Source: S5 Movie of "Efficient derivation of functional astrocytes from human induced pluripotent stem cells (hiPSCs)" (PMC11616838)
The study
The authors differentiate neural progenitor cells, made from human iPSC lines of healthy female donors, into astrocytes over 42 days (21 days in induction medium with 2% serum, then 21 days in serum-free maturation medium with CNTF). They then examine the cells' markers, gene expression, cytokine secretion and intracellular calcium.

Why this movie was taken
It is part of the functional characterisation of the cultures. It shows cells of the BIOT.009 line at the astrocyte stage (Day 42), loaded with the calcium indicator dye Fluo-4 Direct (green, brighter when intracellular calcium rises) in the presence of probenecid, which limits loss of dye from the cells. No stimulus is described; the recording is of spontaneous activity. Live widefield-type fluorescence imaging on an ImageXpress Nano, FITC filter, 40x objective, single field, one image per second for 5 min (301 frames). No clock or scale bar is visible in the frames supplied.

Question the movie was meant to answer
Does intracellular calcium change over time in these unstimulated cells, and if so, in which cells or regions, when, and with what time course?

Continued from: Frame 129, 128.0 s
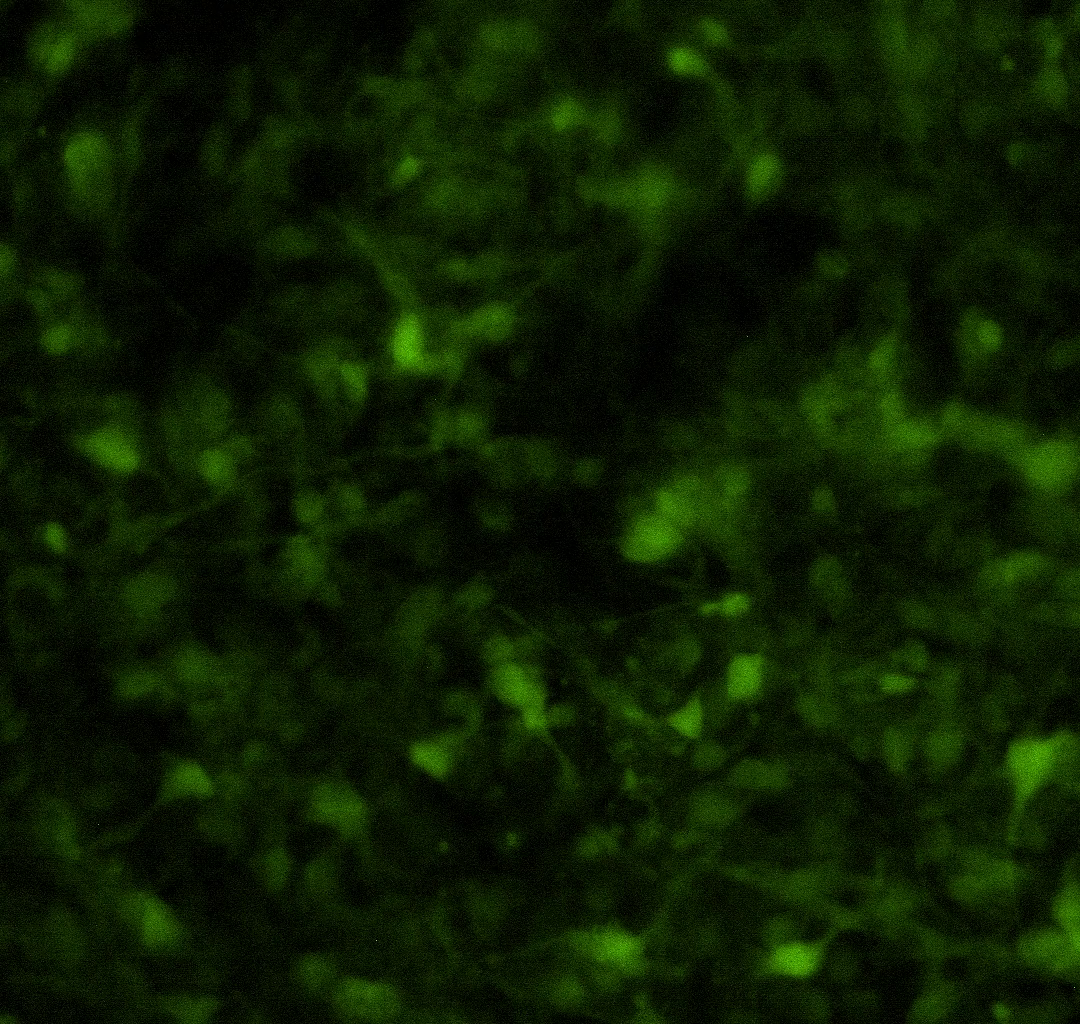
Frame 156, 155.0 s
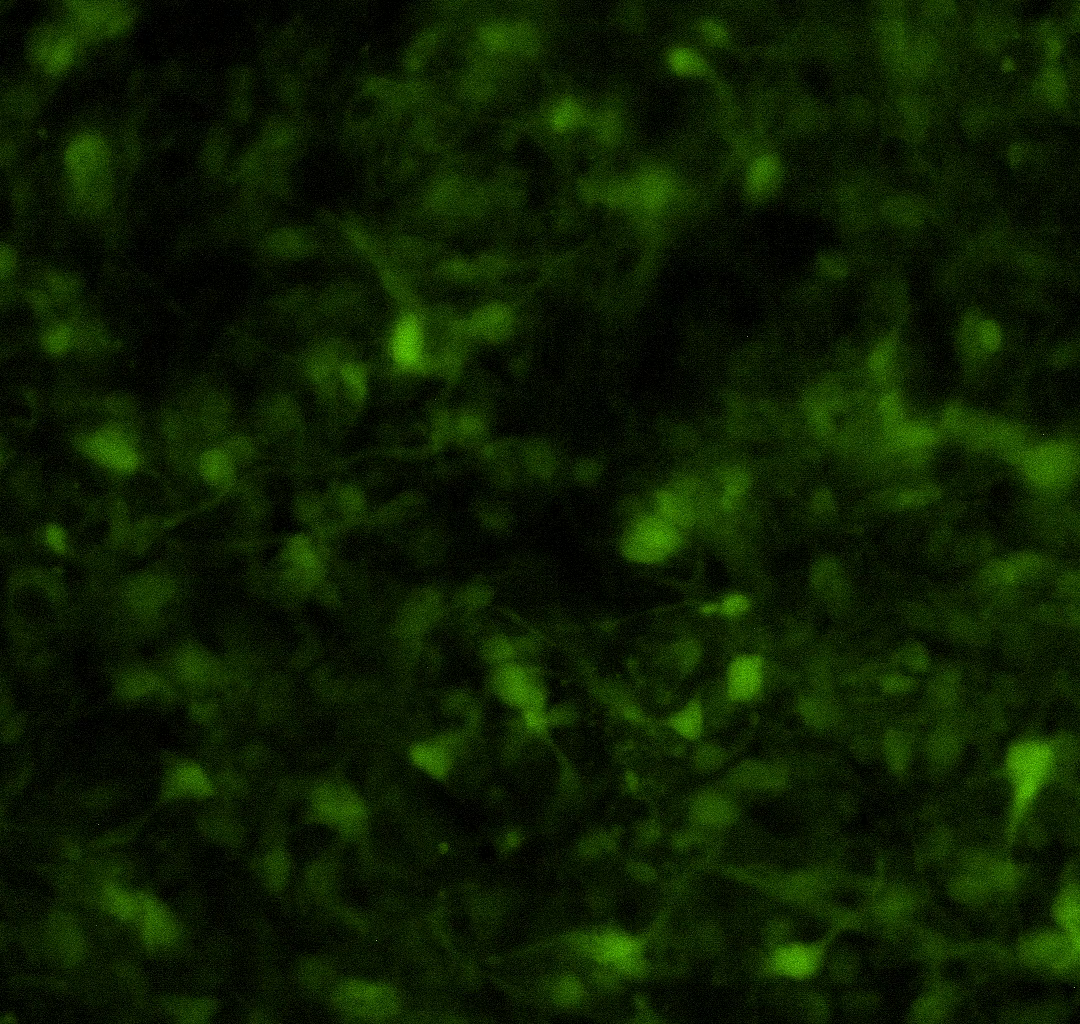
Activity becomes more frequent as the calcium rises noted at 128 s end at their own pace. The fifth wave crosses the long process in about 5 s and reaches the lower-left soma, which peaks at 137 s. It follows a failed fourth wave, so the soma has now answered the first, third and fifth waves but not the second or fourth. A rhythm of about 25 s in the process and 45 to 50 s in the soma would fit a cell body that is slower to recover, though gating by calcium or IP3 level is equally possible.

The small soma above the brightest upper soma is past half-decay by about 136 s, so its event lasted under 20 s. The spindle-shaped cell on the right declines more slowly and is near baseline by 155 s. The patch below the brightest upper soma peaks near 140 s, then dims. The broad shoulder beside the teardrop-shaped cell fades while the teardrop stays bright, so it is probably a separate cell behind it.

The upper part of the mottled patch fires again, peaking at 138 s without spreading. By 155 s the lower-left cell beside the steady soma is bright again, about 77 s after its first event, consistent with store refilling and recovery of IP3 receptors, though two events do not establish a rhythm.

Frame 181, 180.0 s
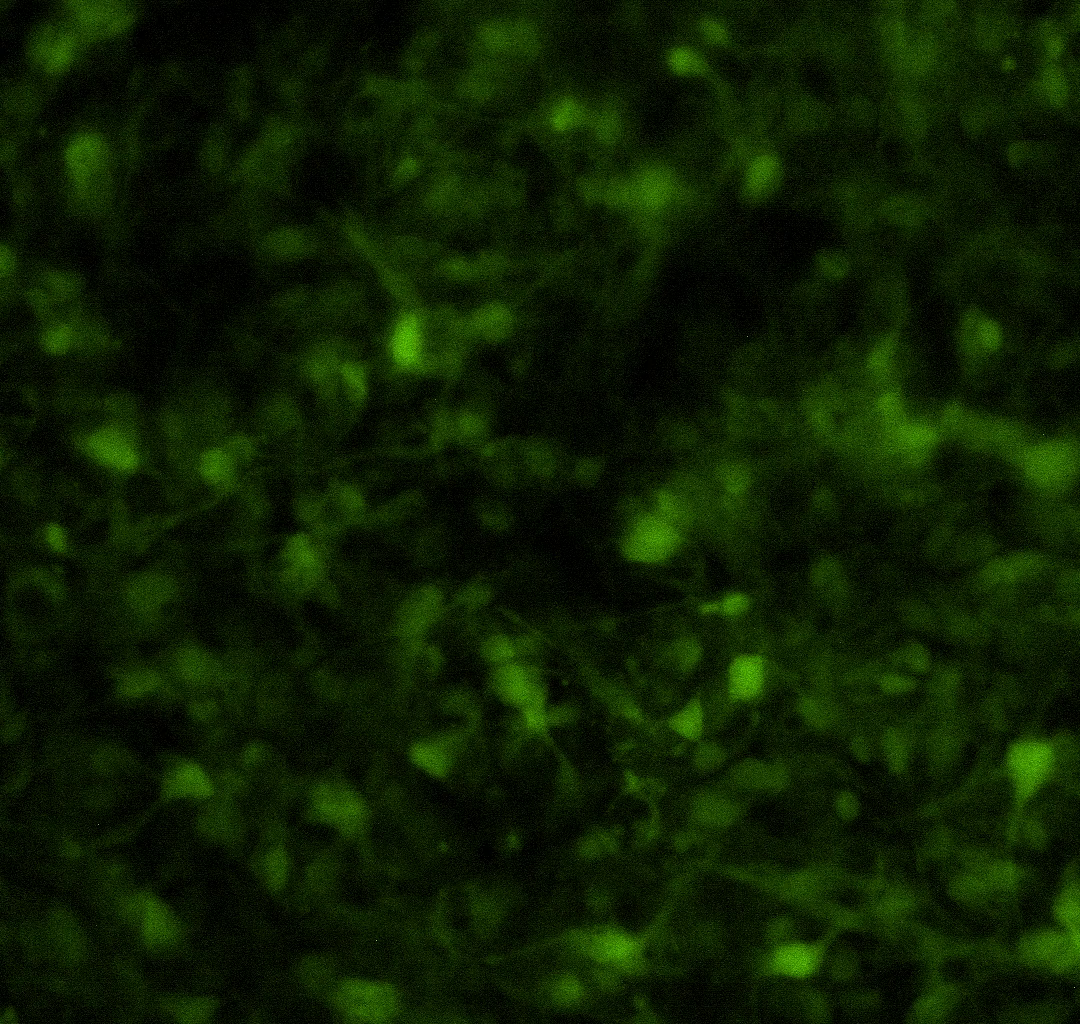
The network is at its busiest, with separate cells rising and falling over the same half-minute. The round lower soma fires a second time, weaker than at 53 s, and peaks at 166 s. A soma at the upper left edge of the field nearly doubles its signal around 167 s. The neck of the teardrop-shaped cell peaks at 159 s, so its dimming by 180 s is the end of a second event about 95 s after the first, rather than a focus change.

A small round soma left of the teardrop, lost in the background until 163 s, is clear by 172 s and remains up at 180 s. Its neighbours stay nearly unchanged, so nothing suggests a wave passing between cells. The small soma above the brightest upper soma is visible again, about a minute after its first event. The lower-left repeat ends by 163 to 168 s, and a slender cell beneath the branching strand also fades.

The sixth wave fades partway along the long process near 159 s and the lower-left soma stays dark. At about 180 s process and soma rise almost together, so the clear process-to-soma order is lost.

By 180 s a thin, branched process below the triangular soma also stands out, perhaps a signal confined to a fine process. The broad cell behind the bright central soma is losing a signal it had held high since about 60 s, either slow clearance or loss of focus.

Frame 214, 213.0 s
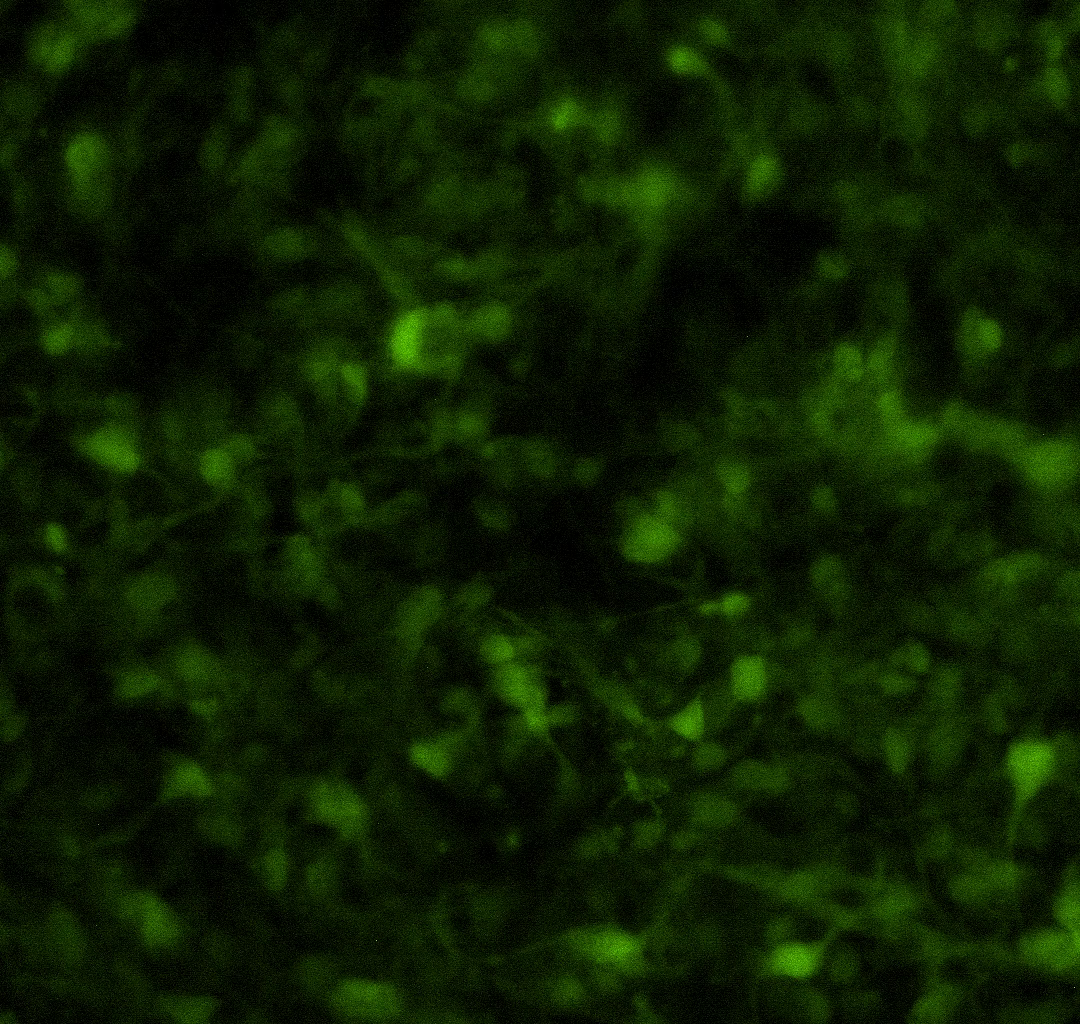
Calcium signals now repeat in several cells, mostly weaker than before, while others end. The crescent-shaped cell makes a slow second rise that peaks near 192 s at only about a fifth of its first, with no steep phase, as if release stayed below the level needed to become regenerative. The small soma at its edge fires its own second event over the same seconds, from about 182 to 198 s. Their overlap could mean coupling, but 80 s earlier this soma fired while the crescent was silent.

The small round soma left of the teardrop cell fades after about 186 s and is lost by 213 s, and the second rise above the brightest upper soma also ends. A new wave leaves the looped end of the long process near 208 s and is close to the lower-left soma by 213 s.

The cell touching the brightest upper soma begins to brighten again by about 212 s, with its process. This is its second event, roughly 155 s after its first, because the patch that lit at 128 s was a different cell below it. The upper part of the mottled patch also fires again, between 210 and 213 s.

The branched process below the triangular soma changes shape, so its appearance may reflect process movement as much as calcium. The boxy soma near it dims after a slow rise that peaked near 176 s, which looks more like calcium falling than steady bleaching.

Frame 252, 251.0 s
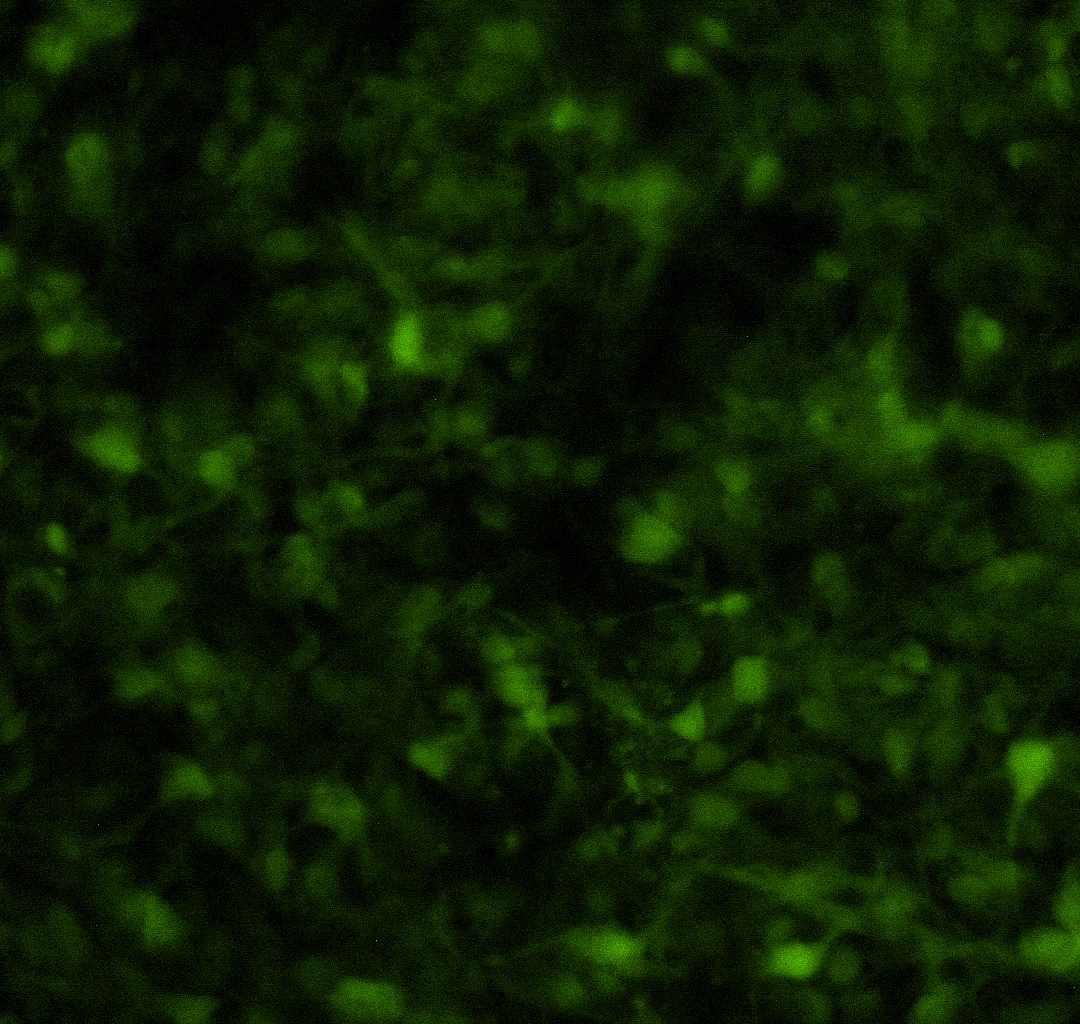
The cell touching the brightest upper soma completes its second calcium event. Soma and process brighten almost together, within about 3 s, peak near 223 s and pass half-decay by 233 s, while the soma beside it stays bright. The first event had taken about 9 s to travel outward along the same process. A whole cell rising at once might mean it was more evenly primed, or triggered at several points. It lasts a little over 20 s, similar to the first, and the onsets are about 155 s apart, so two events give no evidence of a rhythm.

Other cells repeat more regularly. The lower-left cell beside the steady soma fires for the third time, peaking at 229 s, so its events are some 70 to 77 s apart. The lower-left soma at the end of the long process peaks at 222 s, about 9 s after the wave that left the looped end. Store refilling and recovery of IP3 receptors probably set such intervals.

The mottled patch fades by about 232 s. Below it, the small soma that fired at 19 and 80 s brightens again, peaks at 221 s and is lost by about 238 s. Its onset follows its neighbour's, but no advancing rise joins them, so coupling remains unproven.

The uppermost of the stacked somata declines after a long plateau, more like slow clearance than steady bleaching. At 249 s the small soma left of the teardrop cell peaks again, about 75 s after its first event.

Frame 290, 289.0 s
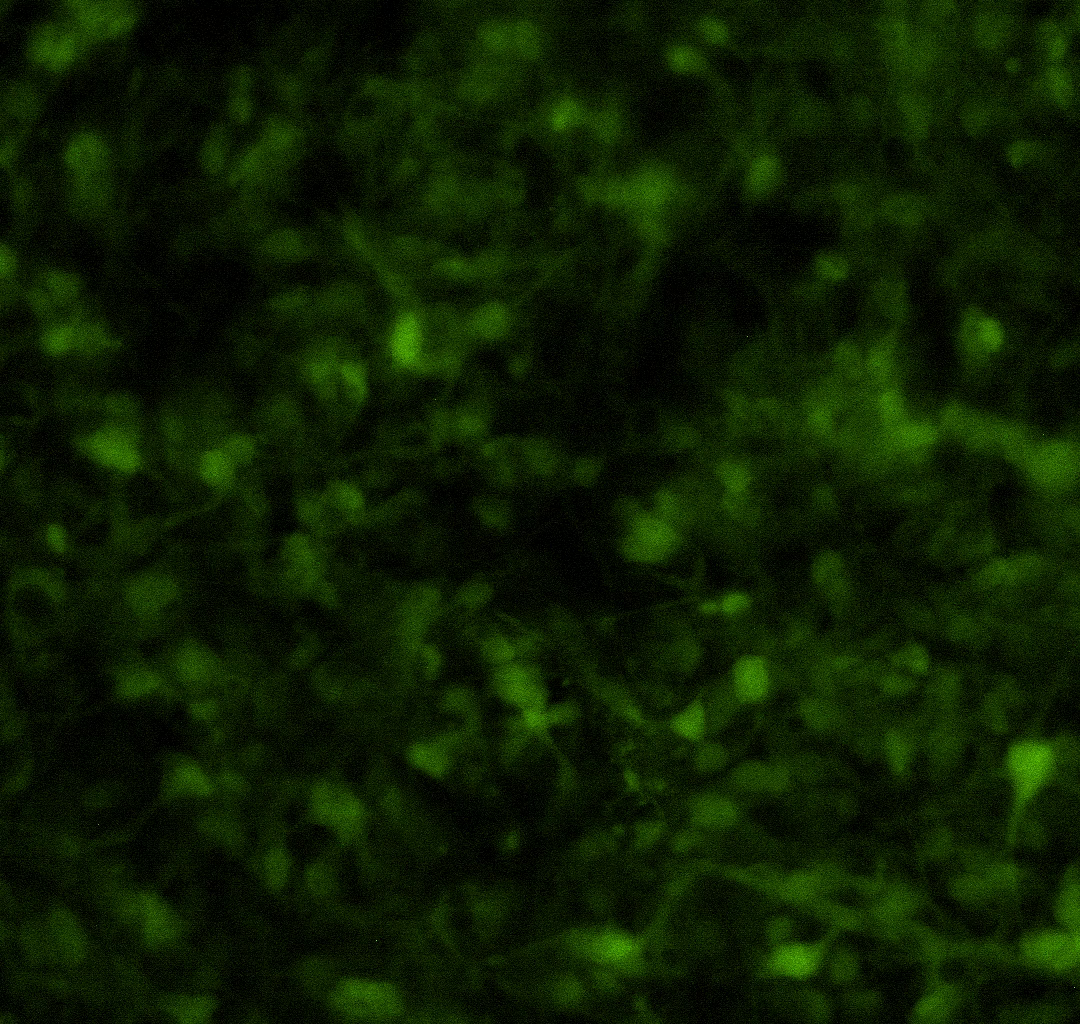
Activity has become sparser, but clear calcium events still start. An elongated cell beside the spindle-shaped cell on the right, quiet for most of the recording, doubles its signal around 275 to 289 s and peaks at 280 s. A small cell at the lower left peaks near 284 s. The small soma at the crescent's edge, left of the stacked somata, rises for a third time and is still up at 289 s, about 95 s after its second event. The mottled patch is beginning to brighten again.

The lower-left soma at the end of the long process makes a weak, broad rise that peaks near 268 s. The process rises only faintly and no longer ahead of the soma, so the orderly wave has broken down. The far-left cell's pulses have also become weak and irregular. Less calcium in the stores or less IP3 could explain this, as could stress from repeated illumination.

The small soma left of the teardrop cell, just visible at 251 s, is lost by 289 s. A compact oval cell at the far left ends a rise of some 20 s, its latest of several, and dims below its starting level.

Some steady somata are also dimmer than at the start, but others are still brighter, so bleaching alone cannot explain the slow changes. The cell touching the brightest upper soma stays quiet.

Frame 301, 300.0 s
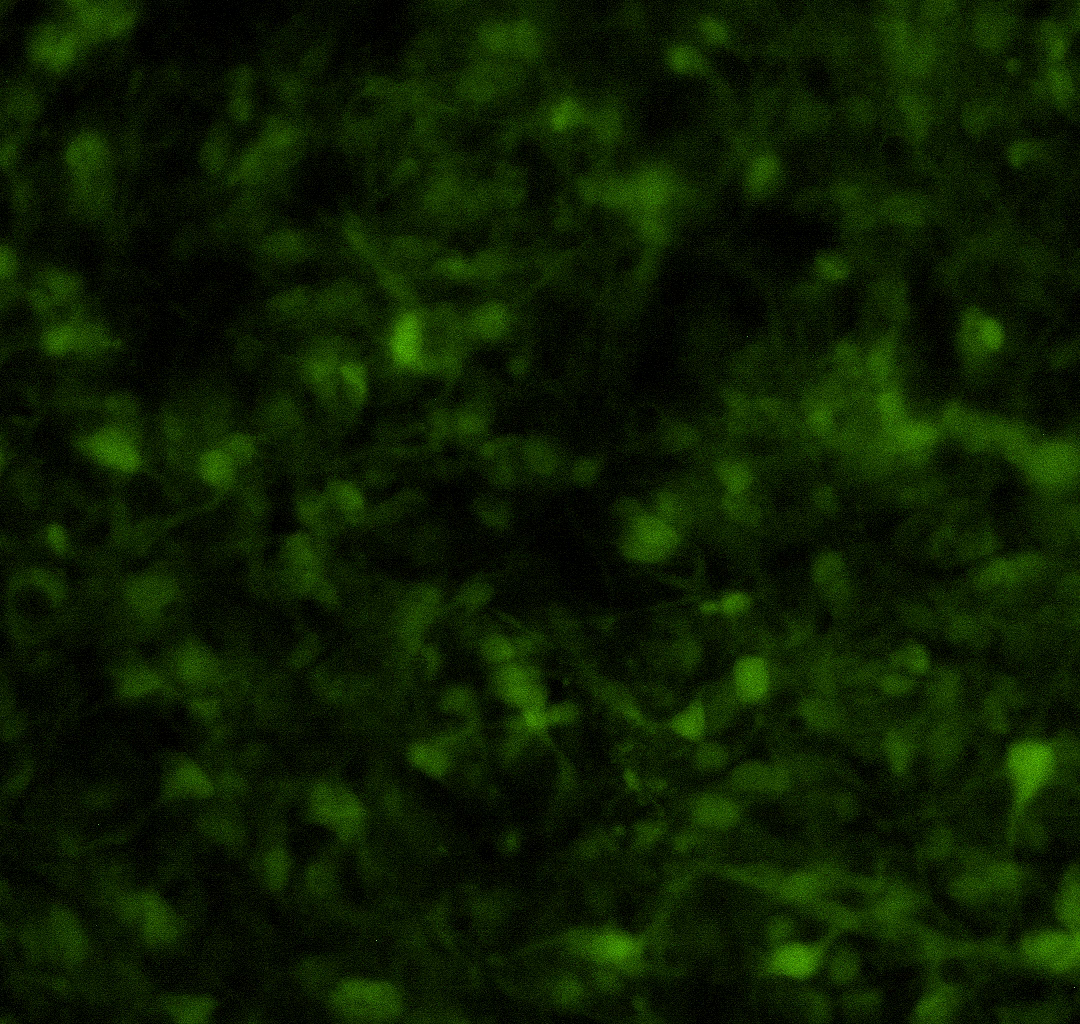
The network ends the recording quieter than at mid-movie but not silent. The upper part of the mottled patch rises again and peaks near 293 s, roughly 80 s after its last event, and a cell below the steady lower-left soma peaks near 295 s. The small soma left of the stacked somata, which doubled its signal in its third event, is declining by 300 s. The teardrop cell and the boxy and triangular somata hold nearly steady, and the cell touching the brightest upper soma stays quiet.

Across the five minutes, these unstimulated cells raised calcium locally, typically for some 10 to 20 s at half height, and many sites fired more than once. A few kept time: a long process at the lower left pulsed about every 25 s, its soma about every 45 s, and the lower-left cell beside the steady soma every 70 to 77 s. Calcium travelled as a wave along at least two processes, toward the soma in one and outward in the other, but no front crossed the field from cell to cell. Store release followed by slower clearance remains the likely mechanism, but without blockers or cell markers neither the calcium source nor astrocyte identity is established.

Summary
Resting cells keep cytosolic calcium low. In other astrocytes, IP3-receptor release or calcium entry raises it, and SERCA and membrane extrusion restore it. Here, cells in a crowded day-42 culture raised Fluo-4 signal unprompted at roughly 100 sites, some of them parts of the same cell, and about 60 fired more than once. A small soma right of centre fired at 19, 80 and 221 s; a round lower soma at 53 and 166 s. The strongest event, in a crescent-shaped cell, began slowly near 48 s, climbed steeply at 59-62 s, peaked around 64-66 s and faded by 91-94 s; a second rise near 192 s was about a fifth as large. At the lower left, waves ran along a long process toward its soma about every 25 s. Beside the brightest upper soma, one cell and its branched process lit at 57-83 s and again at 212-233 s. Faster rises and slower declines fit store release followed by clearance, although the source was not tested. Activity was densest between about 50 and 230 s, then became sparse without stopping.

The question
Yes: calcium changes spontaneously, at many sites but in a small part of the field at any moment. Most events last some 10-20 s at half height. Many fire singly; some repeat regularly, at about 25, 45 or 70-77 s. Calcium travels as a wave within at least two processes. Neighbouring sites tend to fire together more than chance predicts, partly because they belong to one cell, but no front crosses the field. The movie answers less well which cells are active: they overlap, Fluo-4 is not ratiometric, and astrocyte identity is unmarked. The field as a whole brightens by about 13% until some 200 s, then dips slightly, so slow trends cannot be read as bleaching or signalling alone.

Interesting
First, the lower-left process conducts waves toward the soma at a steady two-thirds of a soma length per second, starting near 28, 53, 78, 102 and 127 s. The soma answers the first, third and fifth, but not the second or fourth; later the order breaks down. The timing is fairly certain; that process and soma are one cell is likely. A soma slow to recover, or a threshold for invasion, could explain the alternation. In mouse hippocampal astrocytes, some events also start in distal processes and fail to activate the cell body (PMC11089000). Sparse GCaMP labelling with SERCA or IP3-receptor block would test this.

Second, the cell beside the brightest upper soma spreads its first event outward over about 9 s, but its second, 155 s later, fills soma and process within about 3 s. The patch that lit near 128-151 s is a different cell below it. Faster imaging would show whether the second event has several starting points.

Third, the crescent's ramp and steep rise, then its weak second rise without a steep phase, could mean a threshold at which IP3 receptors become regenerative; this is a guess. The dye needs a control: in rat suprachiasmatic cells, Fluo-4 itself induced calcium spikes (PMC2835761). A genetically encoded indicator, with GFAP and neuronal staining afterwards, would settle whether these rhythms are native and astrocytic.

